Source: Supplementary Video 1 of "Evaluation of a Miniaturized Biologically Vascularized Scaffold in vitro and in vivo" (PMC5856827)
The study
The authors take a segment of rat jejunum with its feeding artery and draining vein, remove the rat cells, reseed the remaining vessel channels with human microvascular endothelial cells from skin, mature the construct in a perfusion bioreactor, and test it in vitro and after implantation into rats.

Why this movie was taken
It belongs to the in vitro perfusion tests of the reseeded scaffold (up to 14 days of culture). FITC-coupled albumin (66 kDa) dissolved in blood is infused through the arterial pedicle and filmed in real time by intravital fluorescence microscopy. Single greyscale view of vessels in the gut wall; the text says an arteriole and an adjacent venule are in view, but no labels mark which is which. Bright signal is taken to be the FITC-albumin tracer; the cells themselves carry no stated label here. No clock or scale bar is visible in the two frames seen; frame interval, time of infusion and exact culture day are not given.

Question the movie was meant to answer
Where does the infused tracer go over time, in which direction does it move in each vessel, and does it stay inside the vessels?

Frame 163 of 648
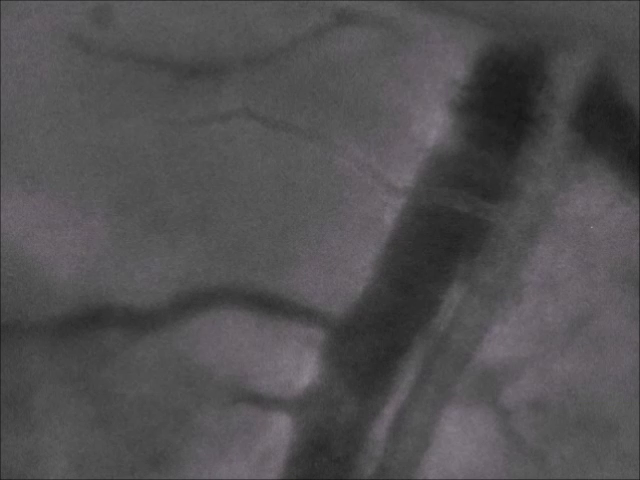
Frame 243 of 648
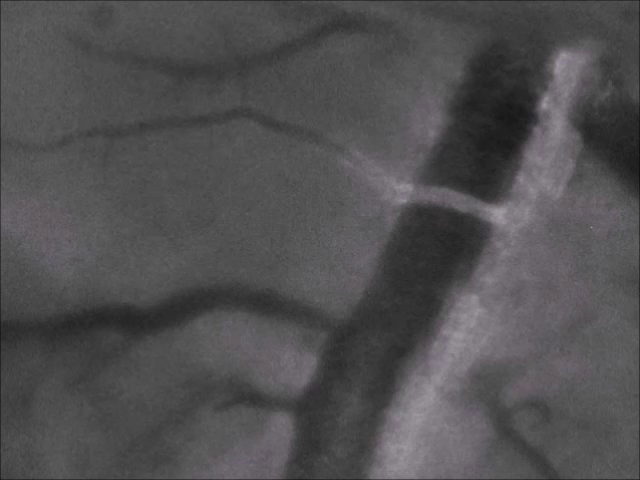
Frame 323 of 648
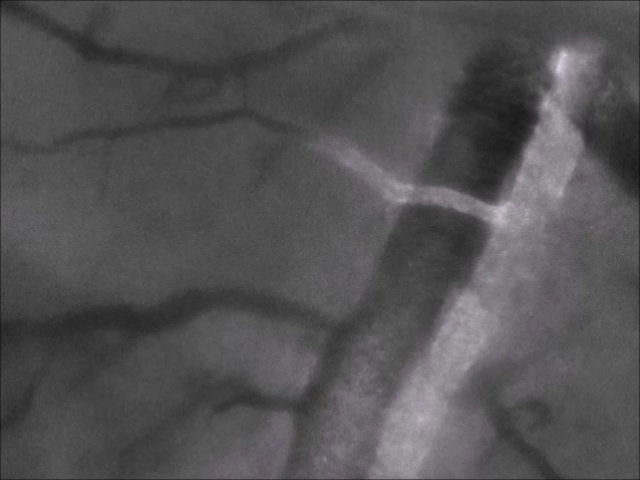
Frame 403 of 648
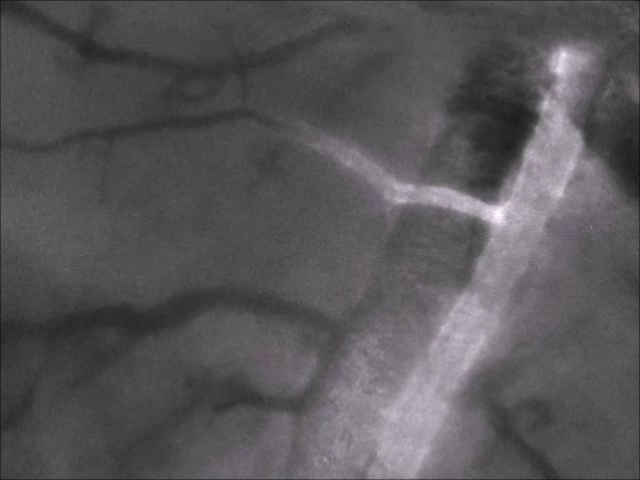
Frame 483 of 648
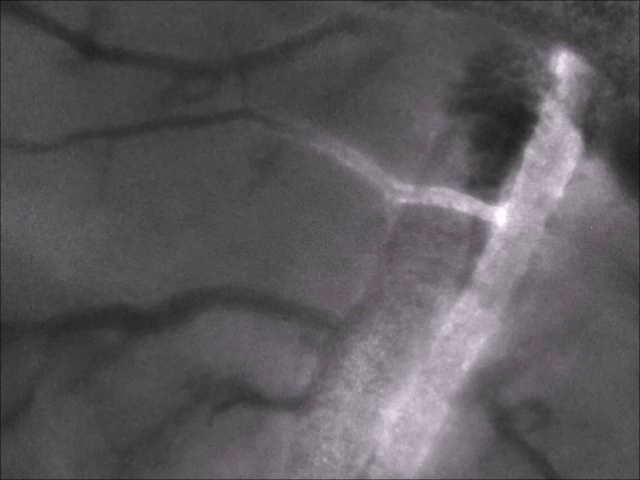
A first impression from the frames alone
Tracer stalls before the fork although red cells had moved far past it. Seen: between frames 146 and 163 a pale streak is replaced by a thin dark line that soon extends toward the edge of view. Tracer then fills the proximal branch, advances slowly, and from about frame 440 stays short of the fork while the dark channels beyond persist. Inference: the branch first accepts a volume of blood and then nearly stops. This resembles filling of a compliant or blind distal bed, or red cells packing against a blocked outlet. The tapering front suits slow mixing at a dead end better than through-flow. Incomplete relining or clot could cause it, but neither is visible here.

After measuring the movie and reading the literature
Side branch fills, stops, then rocks without net flow
In a lab-rebuilt piece of rat gut, one small artery branch takes in a slug of blood, slows to a stop, and then only rocks back and forth near its mouth while the main artery beside it keeps flowing.

What this cannot show comes first: it is one branch in one movie, with its far end out of view, no time base, and no pressure record or stain. The cause of the stall is untested.

The movie follows blood carrying fluorescent albumin through a reseeded rat gut scaffold. The reader noticed that one arteriolar side branch fills with dark blood, then with bright tracer that never reaches the fork. That is real. A dark line replaces the pale streak from frame 157, passes the fork by 161 and nears the edge of view by about 200. The bright front follows an exponential approach (time constant 56 frames) and stalls at about frame 379, earlier than the reader's 440 and about 36 px short of the fork.

The reader's contrast between red cells that passed and tracer that did not needs correcting. Without point selection, texture beyond the fork slows from 7 to 1 px per image by 350-380. From 243 to 403 it moved about 73 px and the front about 69. They form one column; the dark blood simply entered first. Later the pattern beyond the fork at 410-440 matches 560-595 near zero shift (r 0.91-0.93), though fixed shading contributes. Against a full stop, the speed fit levels off at 1.5 px per image, and slow creep to about 470 is not excluded.

From 455 to 597, texture near the mouth moves backward and forward through two cycles, net 6 of 142 px, coherent to about s=210. The main artery meanwhile keeps moving downstream at 9-14 px per image in its trackable phases. Infusion had not stopped; this branch had near-zero net flow. Both reversals fall in slow phases of the artery, but two cycles make this not significant. Drift was at most 0.4 px.

I infer a compliant bed with little outflow (about 50%). The main rival is pressure balance with a second supply: the upper vessel joined to the fork receives blood from outside the view. Packed cells or clot may be the obstruction but are not visible.

The paper uses the movie to show an arteriovenous loop. Fig. 3f' prints the end state without comment; Figs 2, 4 and 5 do not address it. The nearest opened paper reports loss of capillary access in perfused mouse gut explants (PMC9780384). What remains new is the time course in this one branch: filling with blood did not mean through-flow.

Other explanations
1. Pressure balance with a second feed, about 28%. For: the upper vessel, joined to the fork by a fine channel, darkens at its left end at frames 255-281 (85 to 70 grey levels, from 91 at 229), so blood reaches it from outside the view. Against: two opposed inflows still need an outlet, and the pattern beyond the fork is stationary later. Untested: flow direction in the upper vessel (no reliable velocity).
2. Red-cell packing or clot as the obstruction, about 15%; overlaps with the lead. For: the channel deepens and stays dark. Against: depth is nearly saturated by frame 243 while the column still moves; heparinised blood is stated for the macroscopic test, not for this movie. Untested: no stain.
3. Slow through-flow (creep), about 7%. For: 1.5 px/image fit floor. Against: front fixed or slightly retreating from 379 to 597; late pattern match near zero shift.
4. Tracer beyond the fork hidden by depth or absorption, about 5%. Against: front and column displacements agree.
5. Whole infusion stopped, <3%. Against: artery and vein texture moves at 459-597.
6. Drift, repeated frames, display scaling, <2%.
7. Slow mixing at a dead end (reader's reading of the taper): not needed; bulk displacement accounts for the advance.

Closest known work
Nearest opened: PMC9780384 (passages). Ex vivo mouse intestine perfused by a feeder artery: tracer fills capillaries at 1 h, but capillary access is severely reduced at 24-48 h although tissue lives. Same: gut microvessels poorly reached in a perfused explant. Differs: native tissue, end-point dextran images. Left as new: time course of one branch in a reseeded scaffold, i.e. decaying fill, joint front/column displacement, and rocking with near-zero net flow.
PMC5856827 (source, opened): same movie; end state printed, kinetics not described.
PMC8640093 (passages): reseeded lung; authors suggest seeded cells initially occlude small vessels. Same: incomplete outflow. Differs: organ, bulk measures.
PMC13334891, PMC13681361 (listing only): reviews of capillary stalling in brain.
PMC5175441 (listing only): decellularised rat intestine for angiogenesis; no matching flow result in the opening shown.

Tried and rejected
Phase correlation over the tissue left of the artery gave a false 70 px late shift; replaced by local band-passed registration. Artery speed before about 459 was not trackable, so main flow during filling is unmeasured. Left venule and upper vessel gave no reliable velocity. Phase-lock test not significant. The first distal speed fit used selected points; repeated without selection. Block matching in the moving phase gave some inconsistent shifts (e.g. -15, -9, +14 px), probably because motion exceeded the block spacing. Other dark side channels stay without tracer (a check map) but their type and flow are unknown, so they are not counted.

